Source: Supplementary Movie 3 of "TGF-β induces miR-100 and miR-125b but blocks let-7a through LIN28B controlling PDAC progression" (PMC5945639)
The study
The authors raise or lower the activity of two microRNAs, miR-100 and miR-125b, in pancreatic cancer cells and test cell shape, migration, sphere formation and tumour growth.

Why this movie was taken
It is one of three matching scratch-wound time-lapses of S2-007 cells, a human pancreatic cancer line described as highly invasive and metastatic. This one shows clone Z125b-5, which stably expresses a lentiviral anti-miR-125b construct (miRZip) that inhibits miR-125b. The companion movies show a control clone (Zc-11) and a miR-100-inhibited clone (Z100-3). A confluent layer was scratched with a 20 µl pipette tip and rinsed. Single panel, phase contrast, greyscale, no fluorescent marker shown; the scratch runs vertically between two cell sheets. The methods state one image every 30 min for 24 h after scratching; the file has 44 frames, so the exact span is unsure. No clock or scale bar is visible in the frames supplied.

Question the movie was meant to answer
How do cells with inhibited miR-125b move after a scratch, and what happens to the gap over time?

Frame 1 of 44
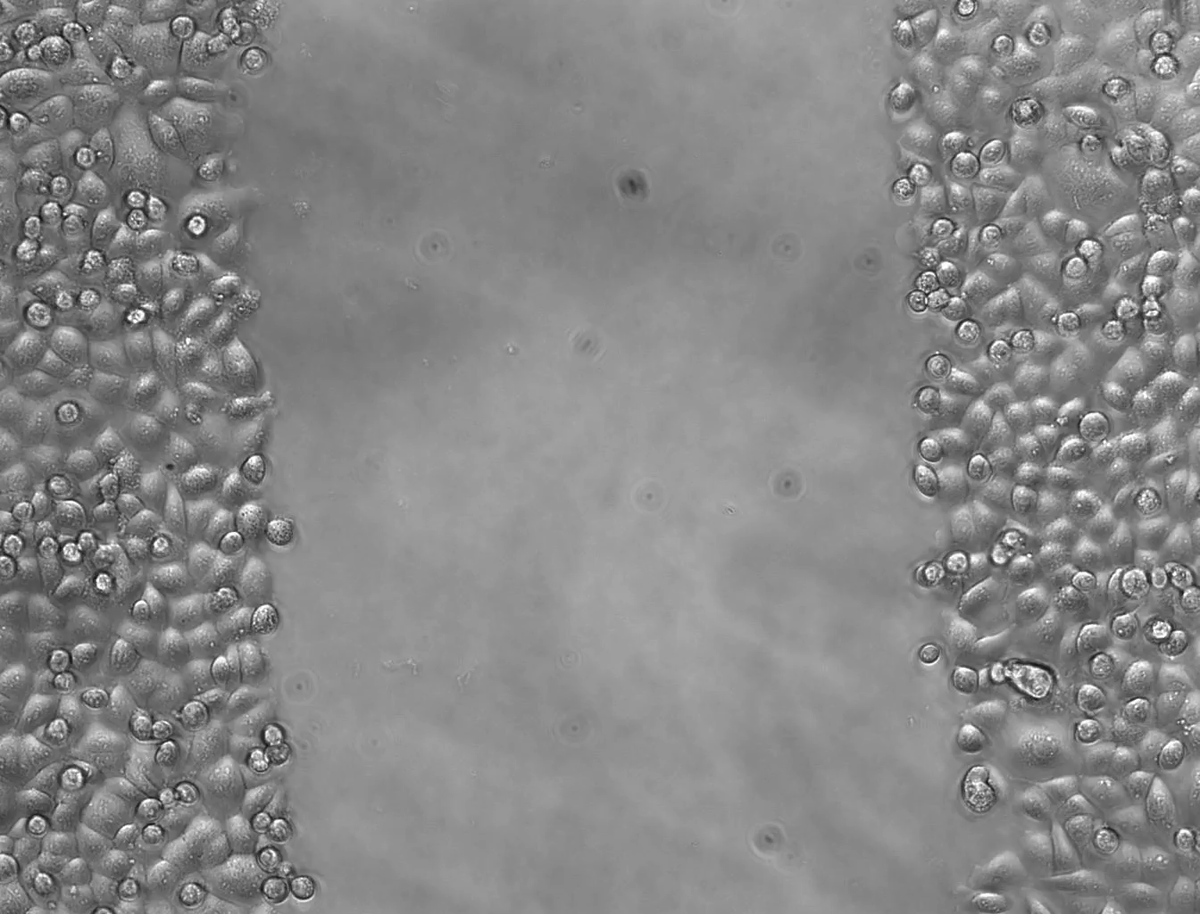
Two sheets of S2-007 pancreatic cancer cells face each other across a strip that the pipette tip has just stripped bare. In a confluent epithelial layer, neighbours limit one another's protrusion. A scratch frees one side of each margin cell, and in other epithelia such cells respond by polarising toward the space. Rac-driven actin assembly pushes out lamellipodia, new integrin adhesions grip the substrate, myosin pulls the rear forward, and cell junctions transmit tension to the rows behind. Gap closure therefore combines crawling, cohesion, spreading and some division.

Here the anti-miR-125b construct should relieve repression of miR-125b's target mRNAs, so the movie tests whether that changes how these invasive cells advance; a verdict needs the control clone.

The system is still at its starting state. The cells behind the edges are tightly packed and mostly polygonal, with occasional very large, flat ones among them. Many margin cells are rounded and refractile, probably partly detached by the tip, and few show a clear broad lamellipodium, so polarised migration has barely begun. The rounded cells scattered within the sheets could be mitotic, dying or loosely attached; one frame cannot separate these. The gap holds no spread cells, so any that appear later must come from the sheets or settle from the medium.

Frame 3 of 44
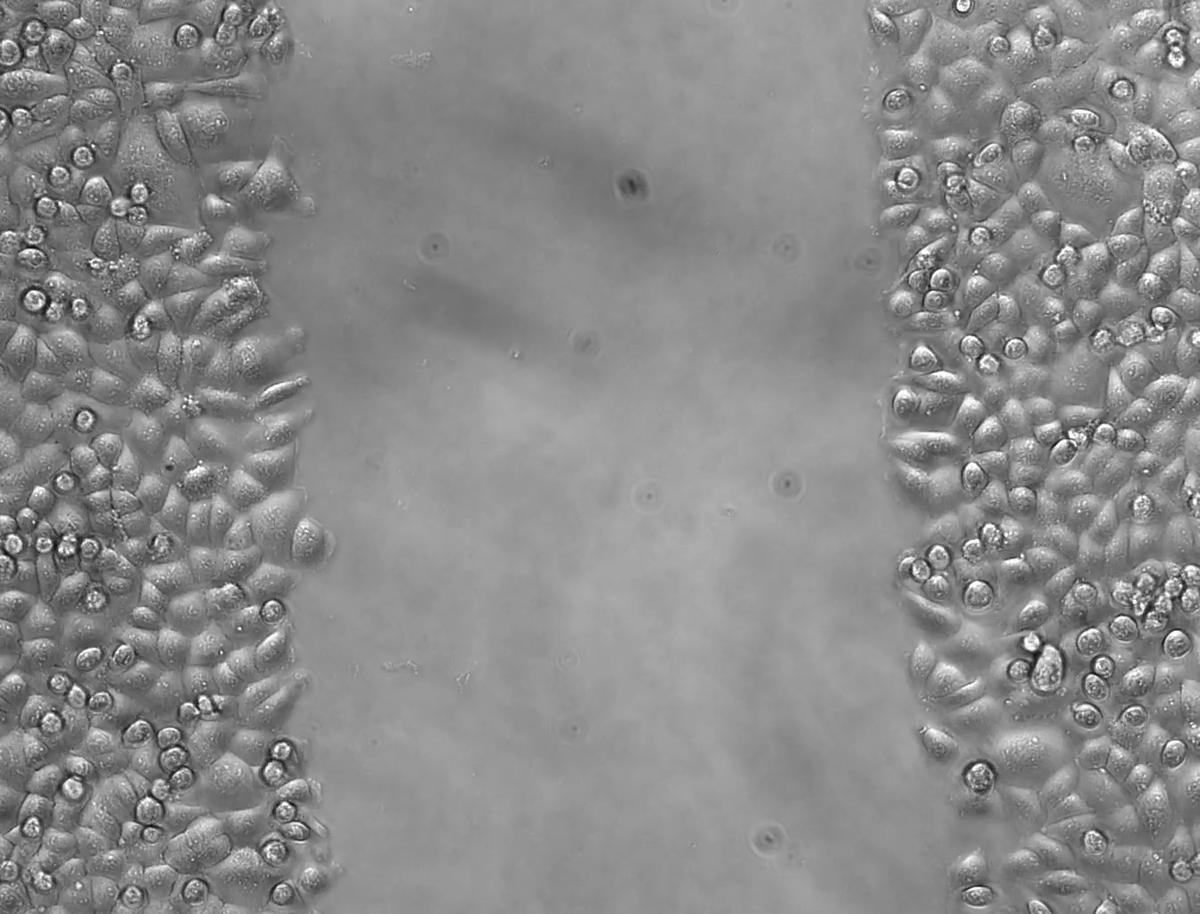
The margin cells are recovering from the scratch and polarising. Many that were rounded at the edge have re-spread, and several on both fronts are now flattened wedges or spindles pointing into the space, with thin, pale skirts ahead of the cell body that are probably lamellipodia. This supports the idea that the tip had only loosened many of them: cells with intact adhesion machinery can rebuild integrin contacts and Rac-driven protrusions within about an hour, the nominal interval here. It is too fast to need new cells.

Both fronts have advanced modestly, narrowing the gap by roughly a tenth, with much of the gain in the first step. That early gain probably reflects spreading as well as crawling. The cells remain joined to their sheets, and those several rows back are still packed and mostly polygonal, so the response is concentrated at the edge. Small rounded clusters persist there, perhaps damaged or still loosely attached.

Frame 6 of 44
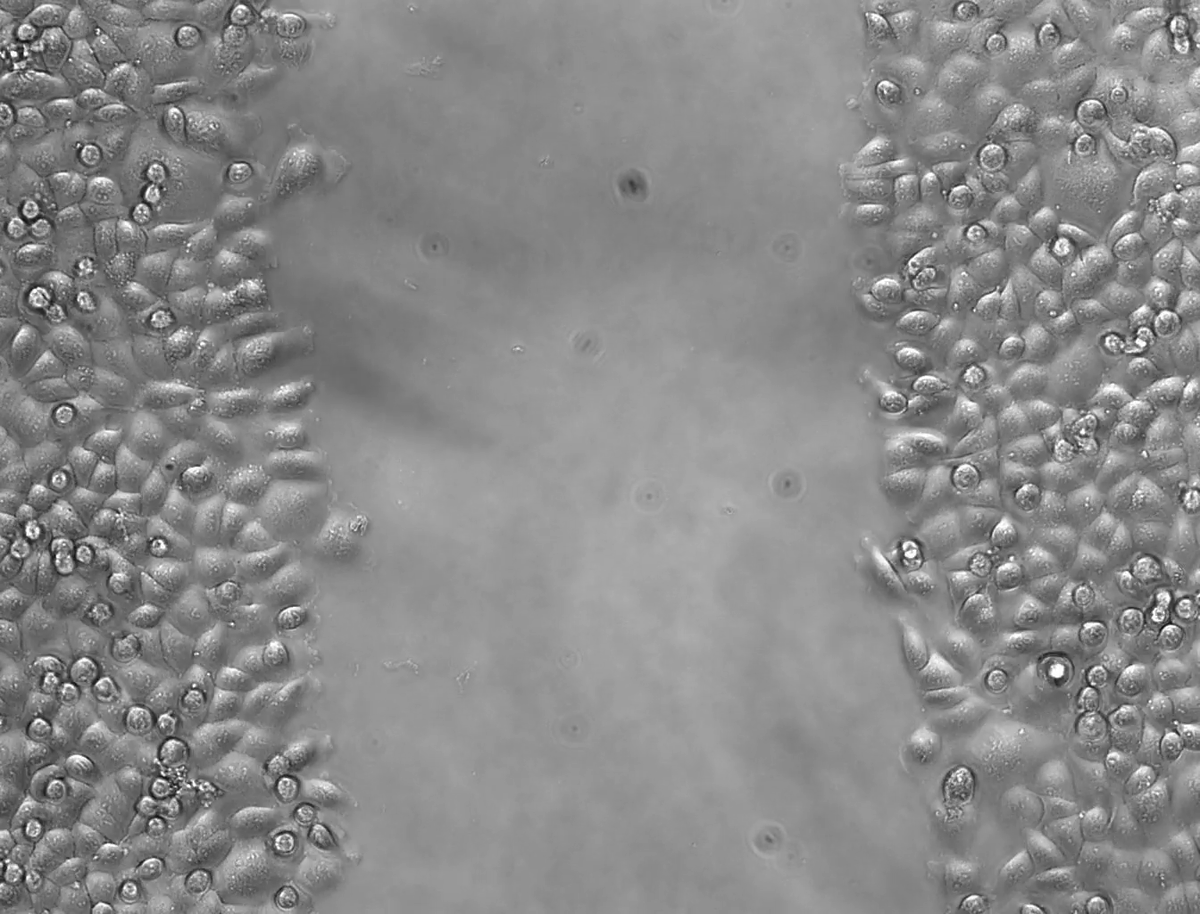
The advance has passed from re-spreading into slower, uneven crawling. Over a nominal 90 minutes the gap narrows by only about another twentieth, less than in the first hour, which fits the earlier idea that spreading supplied much of the initial gain.

Leader-like cells are emerging. One margin cell first elongates toward the space, then fans out a broad lamellipodium while its narrow rear stays close to the sheet; another, ahead of a large flat cell, also pushes forward. Cells between these points barely advance, so protrusion probably outpaces cohesive pulling locally. On the opposite front, wedges and a spindle edge forward, and the rounded clusters there thin out as cells spread, shift or detach.

Near that opposite margin, a large rounded cell turns irregular and blebs without yielding daughters. Death is possible, but so is a loosely attached cell whose cortex is contracting strongly, and only its later behaviour can separate the two. Both sheets remain continuous, and nothing yet shows what miR-125b inhibition contributes.

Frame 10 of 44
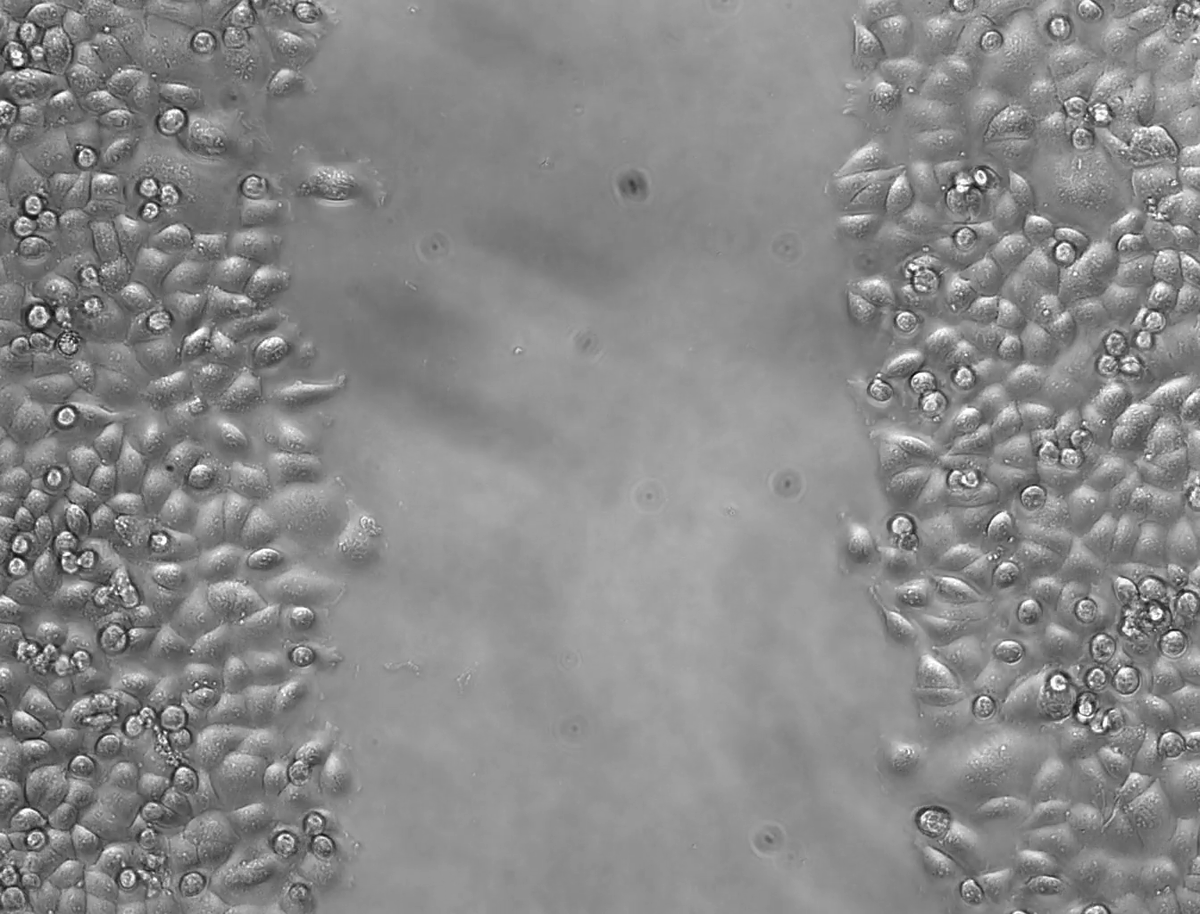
The margin cells keep crawling, but mostly as individuals, so the gap narrows only about another twentieth over a nominal two hours. The leader that had fanned out first turns and elongates straight into the space, and its rear then draws away from the sheet, leaving bare substrate behind it. That fits myosin-driven retraction overcoming cell-cell adhesion, although a thin tether could go unseen. The second leader inches ahead with the large flat cell still close behind, and a neighbour thins into a spindle with a narrow tip. On the opposite front a few wedges and a rounder cell push out.

Within the sheets, rounded cells erupt into granular clusters that mostly last about one frame interval. Several then give way to pairs of smaller, smooth bodies that begin to flatten, so many are probably cells blebbing through cytokinesis; in other epithelial cells the poles bleb as cortical tension rises during furrowing [PMC8654997]. Bright, shrunken bodies that do not re-spread may instead be dying. The bleb-like cell near the opposite margin is now compact and round. In the matching control clone the gap has lost over a third by the same frame, against under a fifth here, so this clone is already slower, although one clone cannot tie that to miR-125b.

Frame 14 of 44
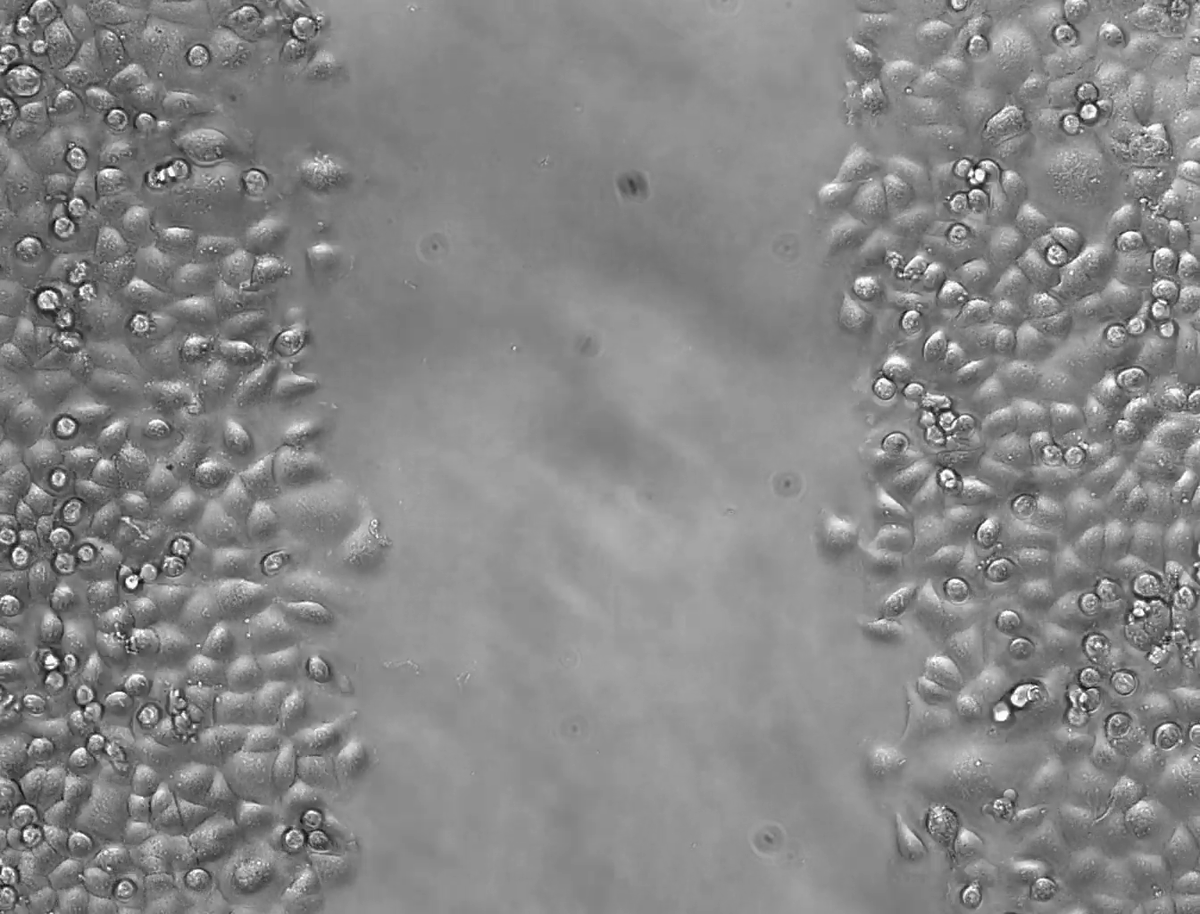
The margin cells are still protruding, but they do not hold their direction, so the gap narrows by only about two percent of its starting width over a nominal two hours. The first leader, separated from its sheet, shortens and broadens without advancing. The spindle-shaped neighbour pulls in its narrow tip within about an hour and becomes blunt. Both fit protrusions whose adhesions fail to mature or whose myosin tension outweighs Rac-driven extension. The second leader barely moves, with the large flat cell still behind it.

Other cells take over: one is now out ahead of the margin near the first leader. On the opposite front, a rounded cell draws ahead and a teardrop-shaped cell emerges. Advance therefore passes between individuals, with little sign of a stable leader pulling a cohesive row.

Division and probable death both go on within the sheets. Well behind the first leader's front, a large sphere lengthens into a bright bar, turns granular for one interval and ends as two flat cells side by side, a clear mitosis. Next to a large flat cell on the opposite front, a spread cell instead shrinks to a small sphere and then to a granular body with a clear blister, which favours death. The bleb-like cell near that margin is mottled, partly re-spread and undivided, so unstable adhesion now fits it better than death.

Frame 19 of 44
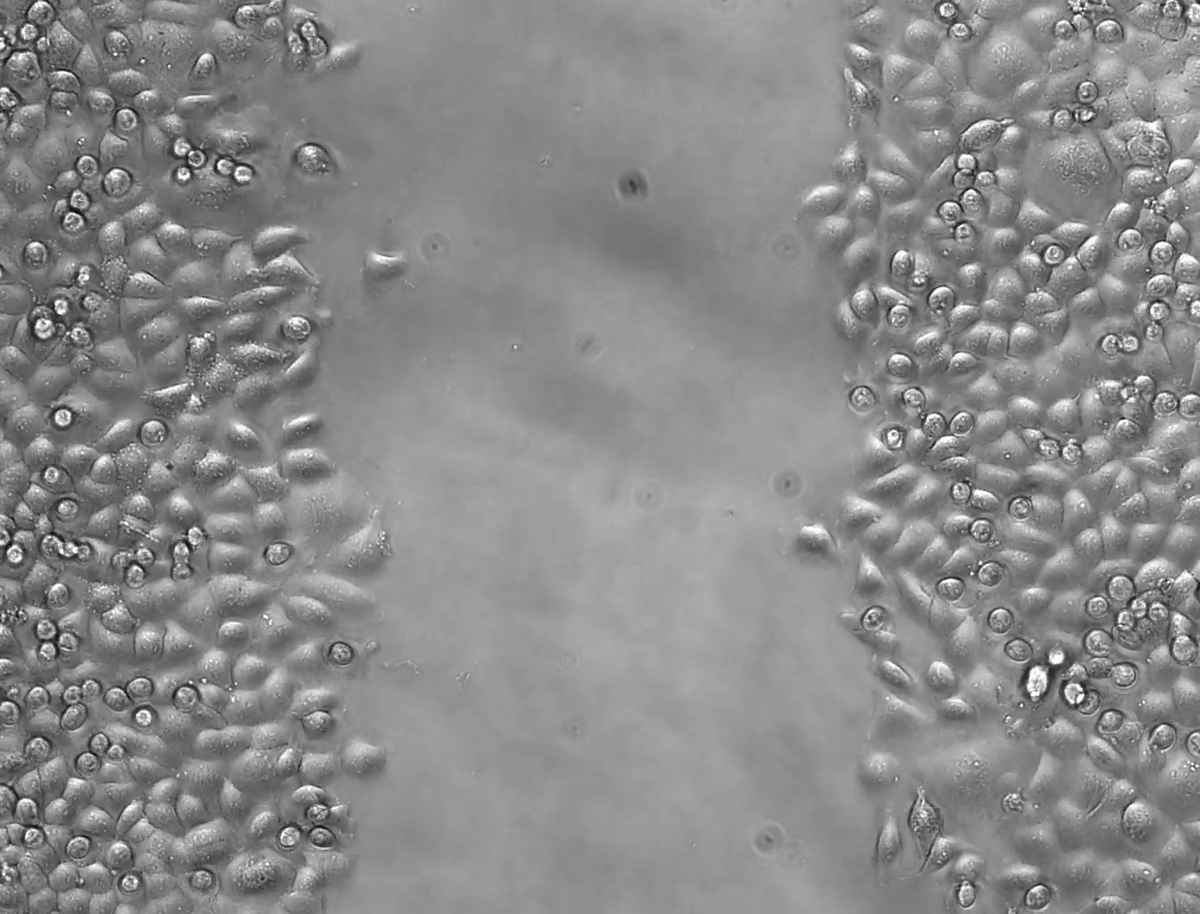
The fronts gain three or four percent of the original gap over a nominal two and a half hours, more on the opposite front, and mainly through individual cells. The cell that had moved ahead near the first leader leaves its sheet by more than a cell length, then nearly stops and changes shape and orientation, probably because it lost its polarity. The first leader instead becomes compact and rounder, through either weakened adhesion or mitotic rounding; no daughters are visible.

On the opposite front, the rounded cell crawls slowly outward and flattens. Margin cells behind and below it elongate and spread apart, so movement there now involves more than the front row, although their differing angles suggest loose coordination. The second leader and its large flat partner scarcely move, while an adjacent cell spreads broadly.

A rounded margin cell on the opposite front blebs on one side, turns lobed and is replaced within about an hour by a smaller round body with a pale spread cell now beside it. Blebbing cytokinesis and apoptosis both fit. The mottled cell near that margin rounds again and then stretches into a spindle with pointed processes, so its blebbing marked unstable adhesion rather than death.

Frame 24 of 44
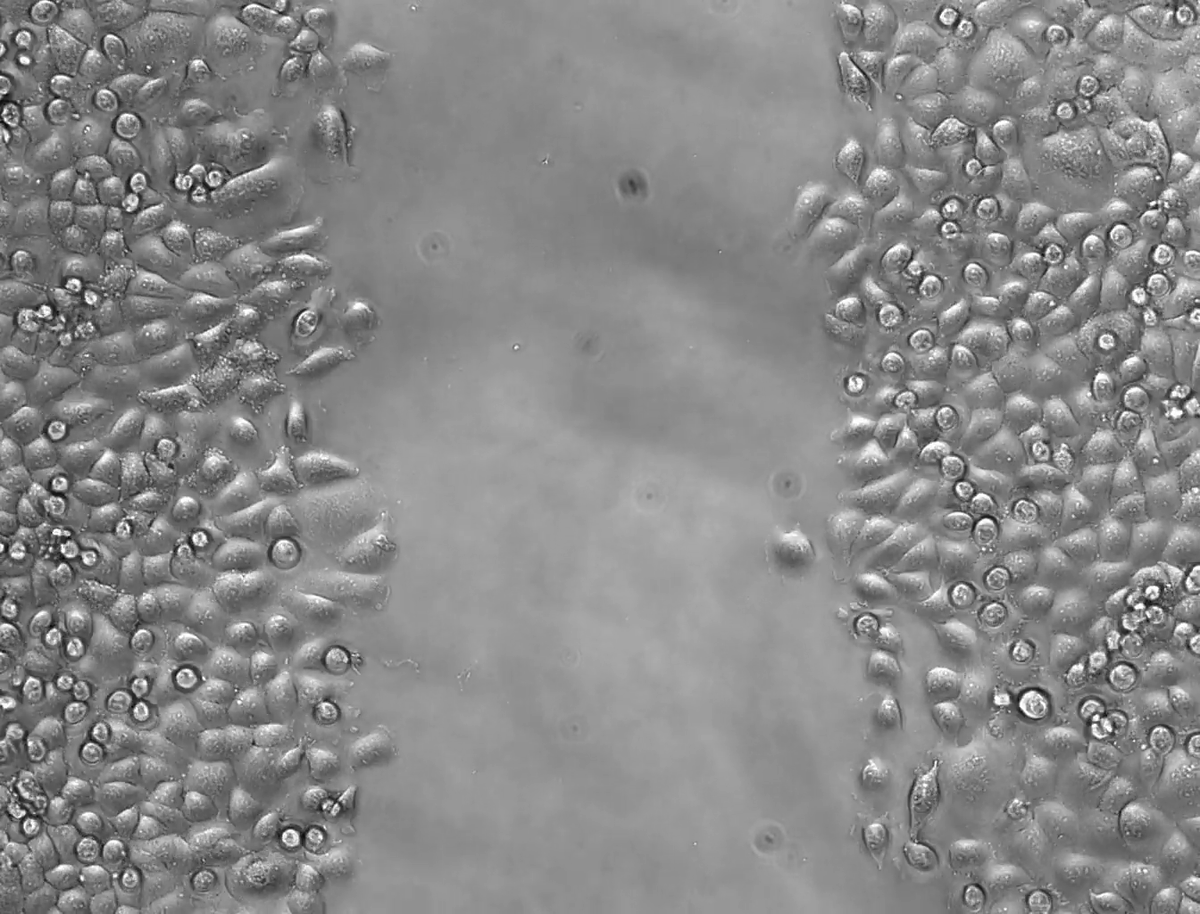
The margin cells keep changing shape without gaining much ground: the gap narrows by only a few percent over a nominal two and a half hours. The escaped cell near the first leader elongates, then turns back and ends up rounded beside its sheet. It probably lost its outward polarity and remade contact with neighbours, so leaving the sheet was reversible, although its final step back is quick enough to leave the tracking slightly uncertain.

The first leader re-spreads as a single cell lying along the margin, which makes mitotic rounding unlikely and favours a temporary loss of adhesion. Its neighbours on that front stretch into wedges and spindles, while the second leader stays put.

On the opposite front, the lone cell inches farther out. Lower down, bare substrate separates front cells from those behind, consistent with weak cohesion. Deeper in, a refractile elongated cell rounds up within about an hour; mitosis, detachment or death could explain that.

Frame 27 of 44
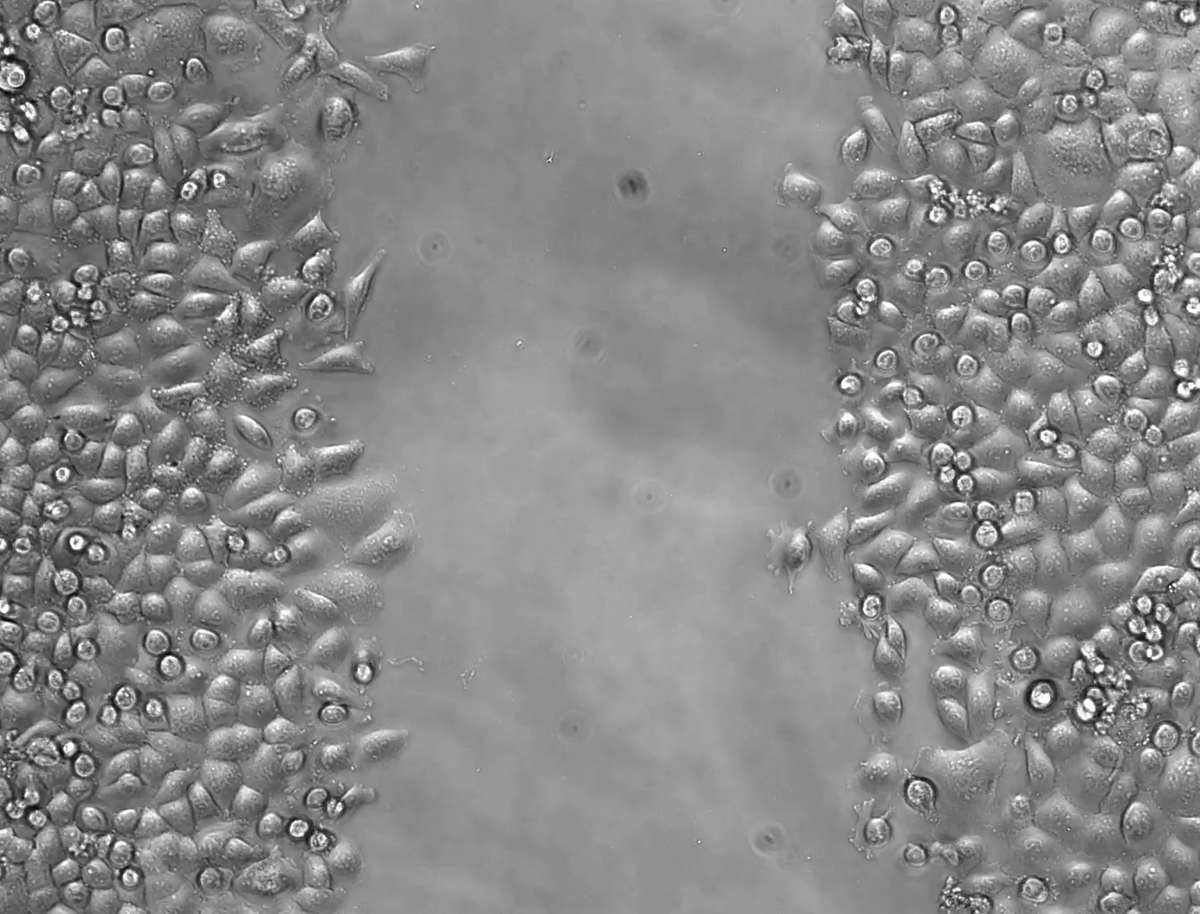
One front resumes crawling while the other mostly changes shape, so the gap narrows only a few percent over a nominal 90 minutes. The second leader and its large flat partner, stalled until now, edge outward together behind broad, thin margins, consistent with renewed lamellipodial extension and with cohesion between them. Near the top of that front, a margin cell stretches outward with neighbours strung behind it.

Polarity elsewhere stays unstable. The escaped cell that had rounded beside its sheet becomes a long spindle again, but mainly along the margin, so it gains little ground. On the opposite front, the lone cell sprouts processes in several directions without advancing; these could be competing protrusions or retraction fibres.

Proliferation probably adds cells just behind the advancing margin: a rounded cell below the large flat one blebs into a cluster for one interval, then leaves two small bodies, and a newly spread cell appears beside the one that stays compact. That sequence fits cytokinesis better than apoptosis, although the compact body has yet to flatten. The refractile cell deeper in the opposite sheet stays rounded without visible daughters, making an ordinary mitosis less likely for it.

